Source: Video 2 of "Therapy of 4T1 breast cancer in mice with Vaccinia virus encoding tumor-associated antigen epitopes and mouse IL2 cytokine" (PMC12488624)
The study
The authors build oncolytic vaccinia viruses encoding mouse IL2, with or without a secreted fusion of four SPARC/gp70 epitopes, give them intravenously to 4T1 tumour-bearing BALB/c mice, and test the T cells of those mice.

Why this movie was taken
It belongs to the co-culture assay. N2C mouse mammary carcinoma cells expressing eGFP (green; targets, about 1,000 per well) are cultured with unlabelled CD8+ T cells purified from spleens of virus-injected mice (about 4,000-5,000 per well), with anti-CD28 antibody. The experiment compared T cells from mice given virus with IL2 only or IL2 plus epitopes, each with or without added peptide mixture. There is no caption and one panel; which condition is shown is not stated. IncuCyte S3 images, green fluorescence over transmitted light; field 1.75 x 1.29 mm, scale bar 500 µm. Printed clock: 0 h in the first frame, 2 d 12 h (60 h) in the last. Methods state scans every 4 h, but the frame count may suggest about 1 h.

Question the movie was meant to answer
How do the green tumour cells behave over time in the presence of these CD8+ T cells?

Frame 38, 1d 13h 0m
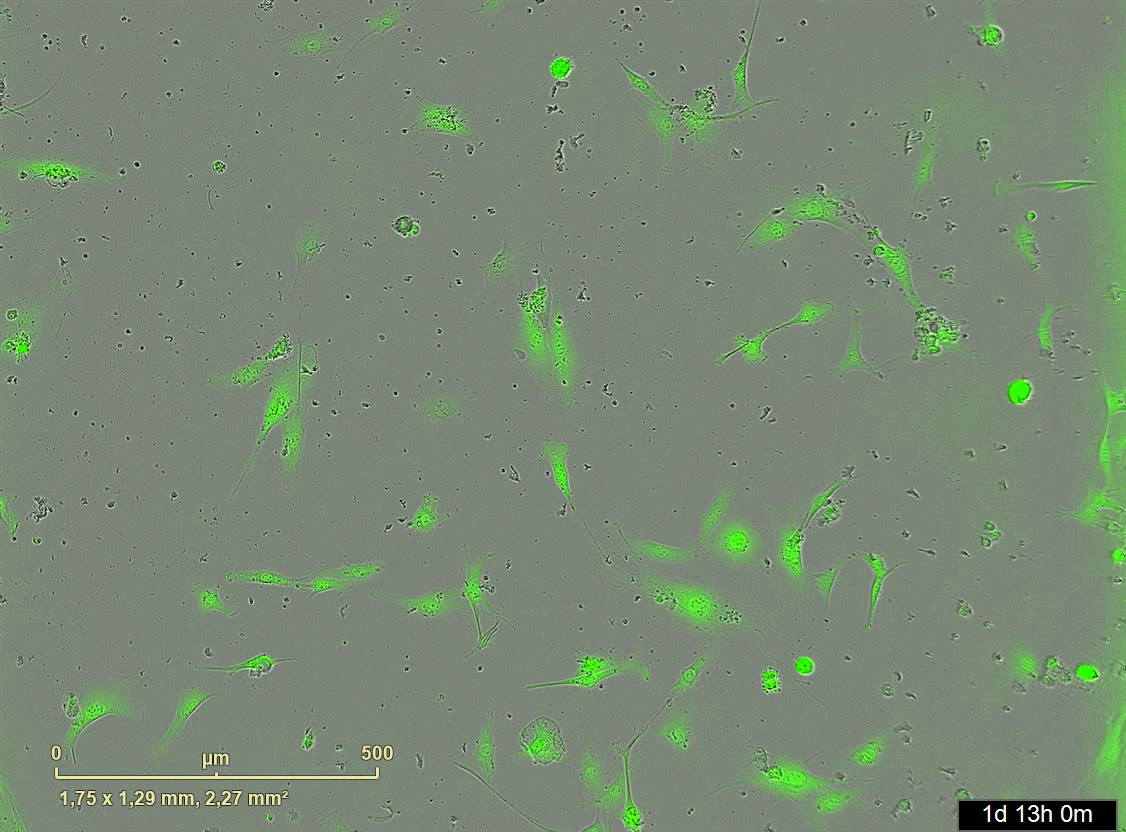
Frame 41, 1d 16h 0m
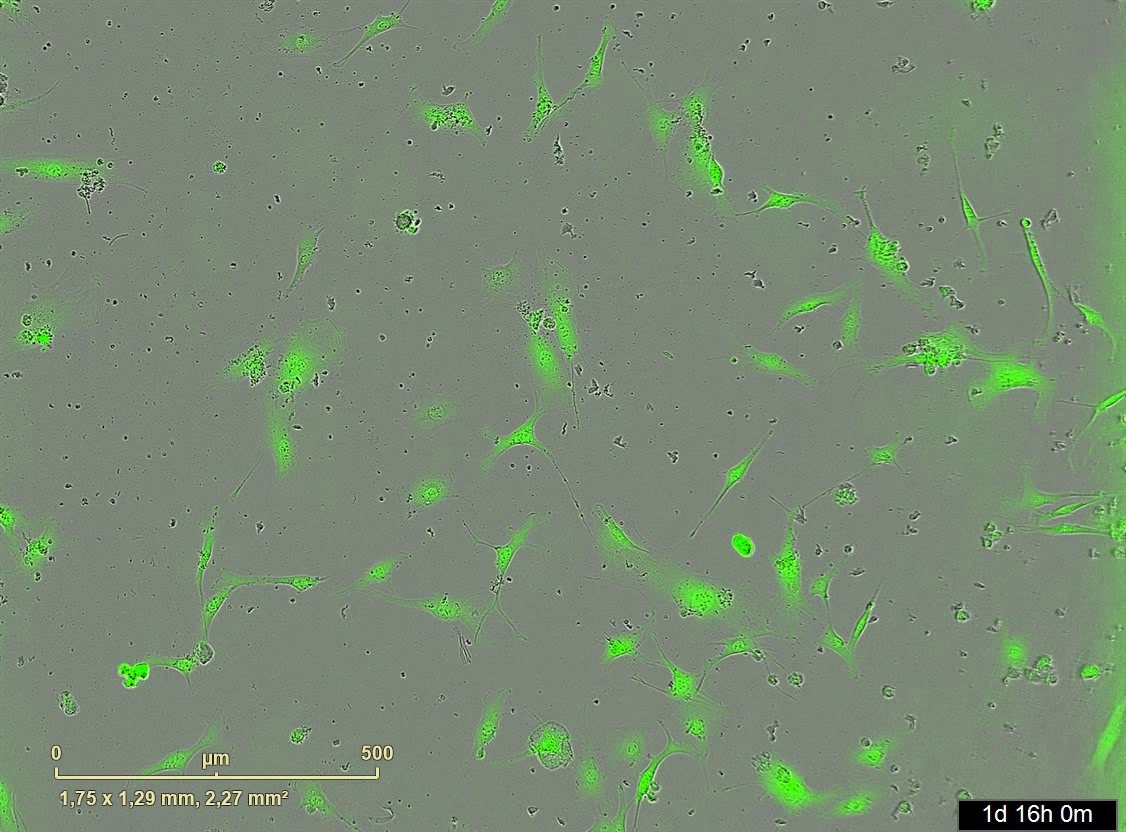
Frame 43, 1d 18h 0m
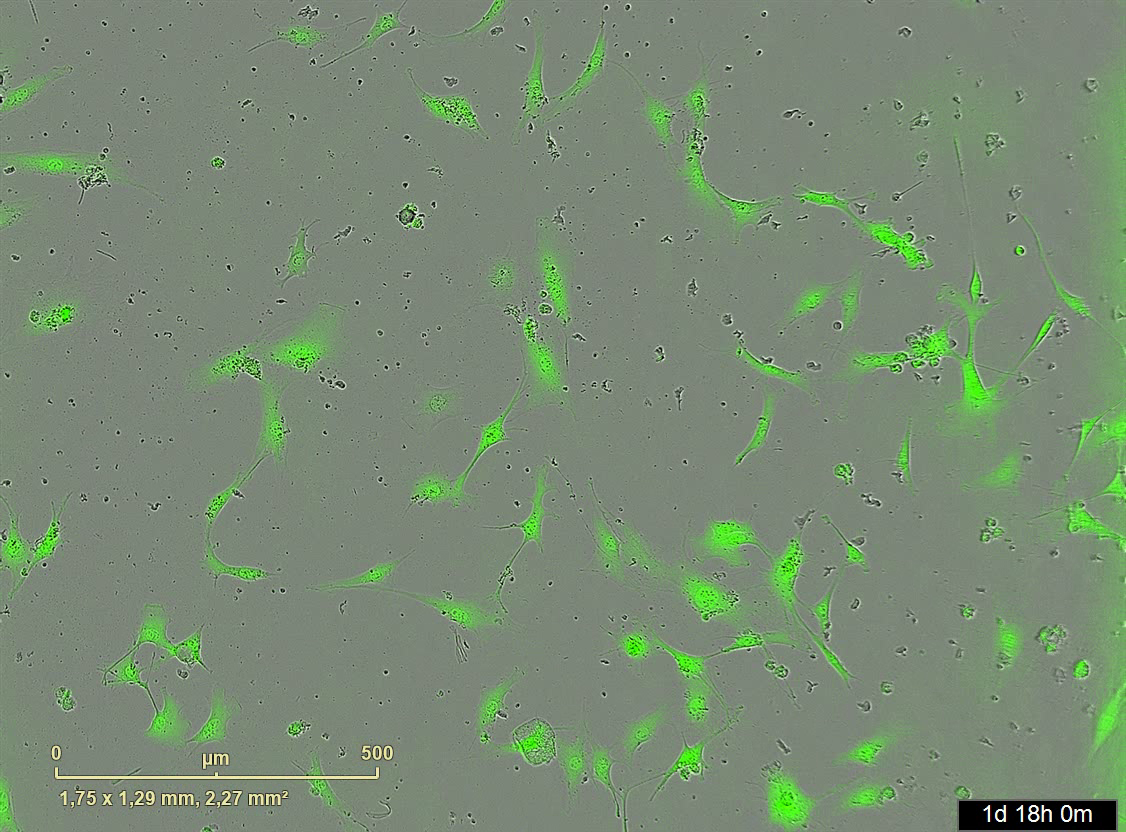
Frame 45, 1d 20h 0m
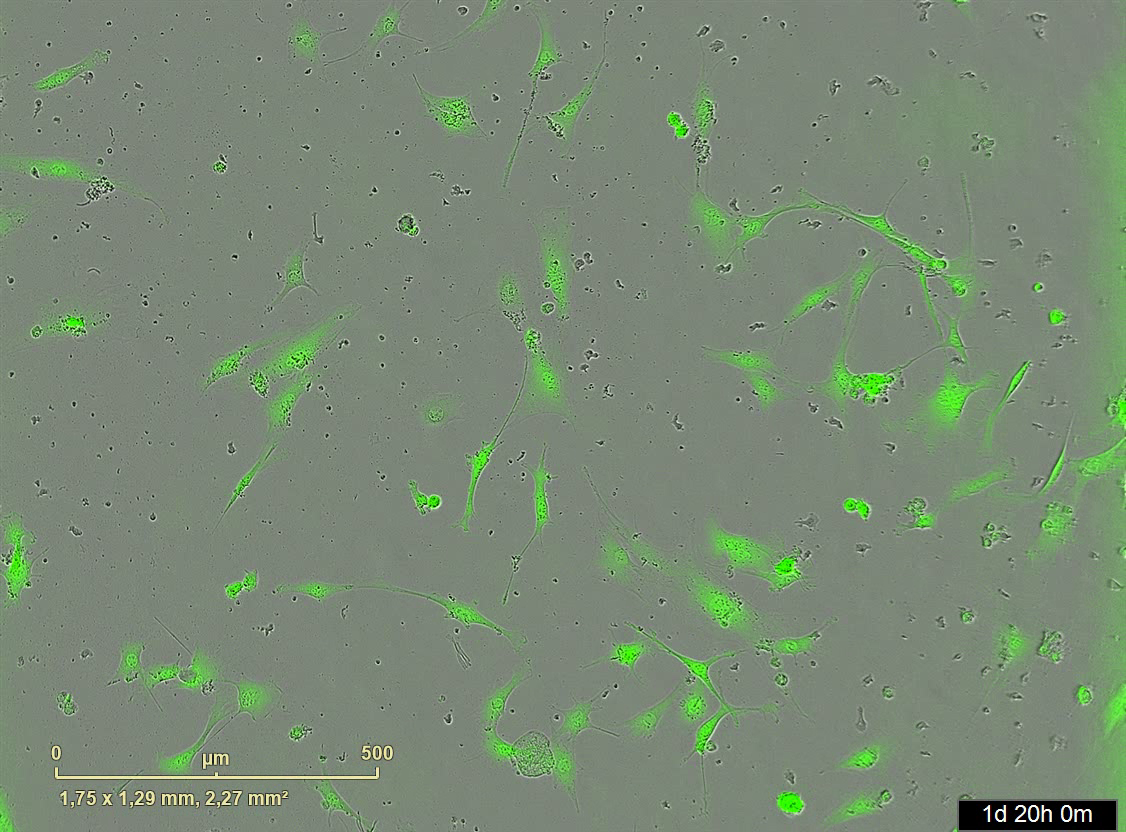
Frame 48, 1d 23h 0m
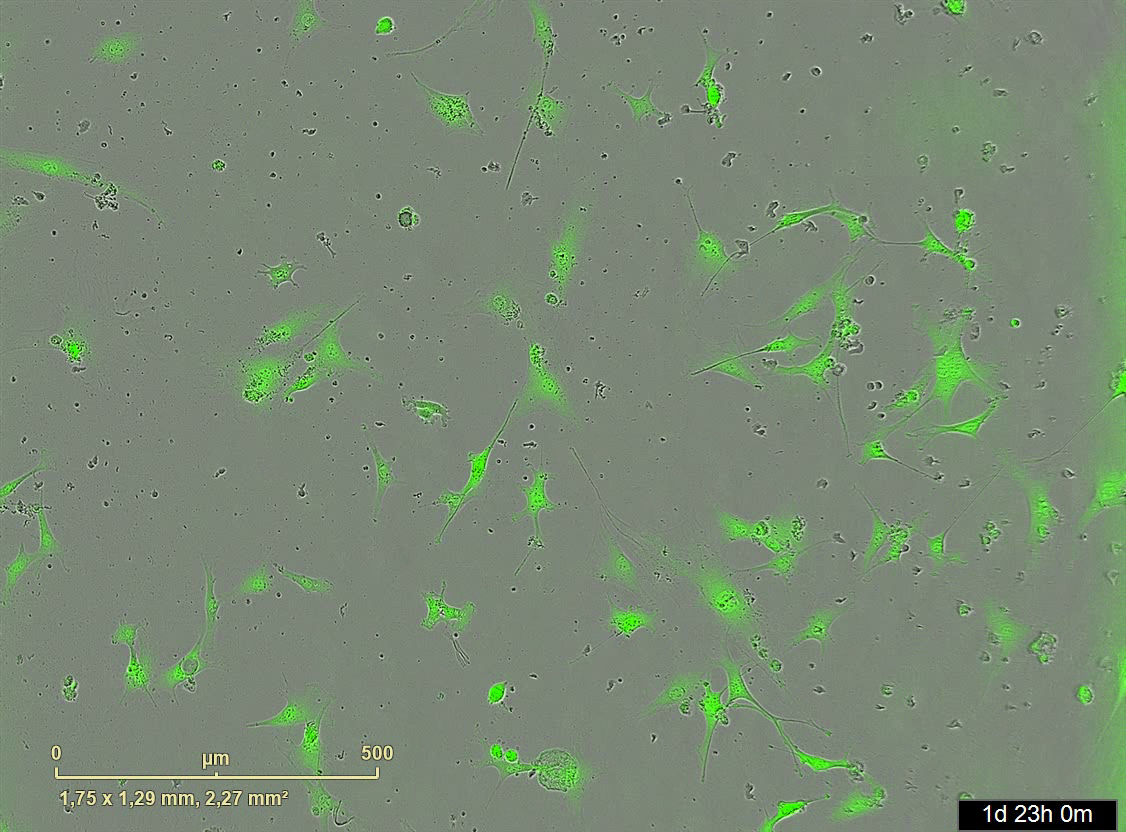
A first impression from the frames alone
A small rounded eGFP-positive body holds its signal for most of a day instead of emptying. Frames: after a large cell near the right edge collapses, a compact bright body remains near one place from about 37 h to at least 56 h, and apparently near the end, without clearly spreading, dividing or becoming an eGFP-poor ghost. Most other collapsed bodies empty within one to several hours. Inference: it could be a sealed cell fragment, a living cell unable to re-spread, an arrested cell, or a fixed corpse that traps eGFP. This matters because bright round bodies are counted as live targets, and eGFP retention may not mean viability.

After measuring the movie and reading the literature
Collapsed tumour cell leaves a lasting green remnant
One tumour cell covered by small cells rounds up, loses most of its green signal within about three hours, and leaves a small body that stays evenly green for the remaining 22 hours, as the dimmer remains of 12 other collapsed cells in the same movie also do for at least ten hours.

What cannot be settled comes first: the movie has no viability, membrane, nuclear or T-cell label, so whether this body is dead, sealed or nucleated is untested, and killing by T cells is inferred.

The body itself is real and is one object. It appears in all 24 hourly frames from 38 to 61, about 22 µm across, with its own transmitted-light outline. From frame 39 its green sum stays at 19,271 +/- 976 units for 22 hours, with almost no trend. It does not spread, divide or fade. It jumps about 30 µm twice, which looks passive.

The contrast drawn by the first reader fails. The body did not hold its signal instead of emptying. Its parent, a large spread cell covered by small granular cells, rounded at frame 36 and read 160k, 122k, 63k, 24k and 22k in frames 36-40. The first value is clipped, so the residue is at most about 14% of that peak. The last fall occurred while a gain step brightened the field by 23%; the same step is a spike in all curves of Figure 5A.

To ask whether the residue is special, I took a census of saturated round-ups: 129 threshold events, most of them divisions or moving cells. Thirteen, including this one, left a compact remnant that stayed in place for ten hours. All 12 comparators kept a residue above empty sites (2,061-14,134 units against 52 +/- 397), 3-21% of their recent peak; this body kept 19% by the same measure. Eleven of 12 changed by less than 4% per hour. Remnants that drifted away were not measured, so this says the pattern is common, not universal.

Two results go against calling it ordinary. It is the brightest of the 13, 1.4 times the next, and its share of the last bright frame, 38%, exceeds all 12 comparators (3-32%). It also emptied over three frames, while most dropped in one.

The best reading is a corpse or non-viable fragment with trapped eGFP (about 80%); a living arrested cell or fragment is about 15%. Video1 gave no repeat: 0 of 1.

The frames match Figure 5E, and the body is visible but unmarked in panel l. Figures 4 and S6 show the sister assay without following remnants. The paper plots total intensity, not counts of round bodies.

Sudden loss of fluorescence on T-cell-induced necrosis is published (PMC9043813), as is GFP retention in apoptotic cells (PMC6100089). What remains is the size and duration of the residue in one well: a small assay caution.

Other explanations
(1) Living arrested cell or living sealed fragment that cannot re-spread: about 15%. For: brightest residue, constant signal, Video1 has a round body that held signal 46 h. Against: large prior signal loss, no recovery, no shape activity. Needs annexin V, a membrane-impermeant DNA dye and a nuclear label; not possible here.
(2) Different bodies in turn: under 2%. One body of constant size and brightness in 24 of 24 hourly frames; no second candidate.
(3) Display, gain or edge-glow artefact producing the plateau: about 3%. Gain steps at 38 and 42 h are real, but the body has its own transmitted-light outline, is unsaturated, and empty sites read 52 +/- 397.
(4) A fixed corpse versus a sealed fragment: not distinguishable with these data; both are inside the best explanation.

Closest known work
Nearest: PMC9043813 (opened, passages). CTL-attacked NALM6 cells with a GFP-RFP reporter: apoptosis keeps GFP, necrosis is a sudden drop of fluorescence. Same: abrupt loss. Differs: suspension leukaemia cells; the passages read do not follow the residue. Left as new: only the size (3-21% of peak) and at least 10 h persistence of the residue in adherent carcinoma cells in one well.
PMC6100089 (opened, passages): GFP intensity does not differ significantly between live and apoptotic cells; perforation causes loss; multiparametric assay advised. Same caution about GFP as viability; toxins and flow cytometry.
PMC10611922 (opened, passages): pyroptotic corpses release soluble proteins and keep organelles. Corpse persistence; a different death.
PMC8410835 (opened, passages): several CTL add hits on one tumour cell; no residual GFP.
PMC4820656 (opened, passages): NK assay with a dye that stays in dead targets.
PMC5682879 (abstract only): death and lysis separable in pyroptosis.

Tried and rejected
First tracker jumped to the edge glow after frame 45 and one script failed; replaced by stage-aligned top-hat tracking. The census tracker also loses the focal body at one frame, giving its low of 469 and slope of -3.5 %/h; the hand-checked track shows neither. A high brightness threshold made the body look unique (no other track above 6 frames); a lower one gave 21 tracks of at least 10 frames, so uniqueness in kind was rejected. Five comparators chosen from persistent tracks were replaced by the census; one of them, (902,808), was not flat (0.3-4.6k), and my earlier 9-22% range is replaced by 3-21%. Spread-cell totals before frame 36 were not used because of edge glow. Bleaching as the cause of loss: rejected, since the loss is abrupt and the plateau flat.

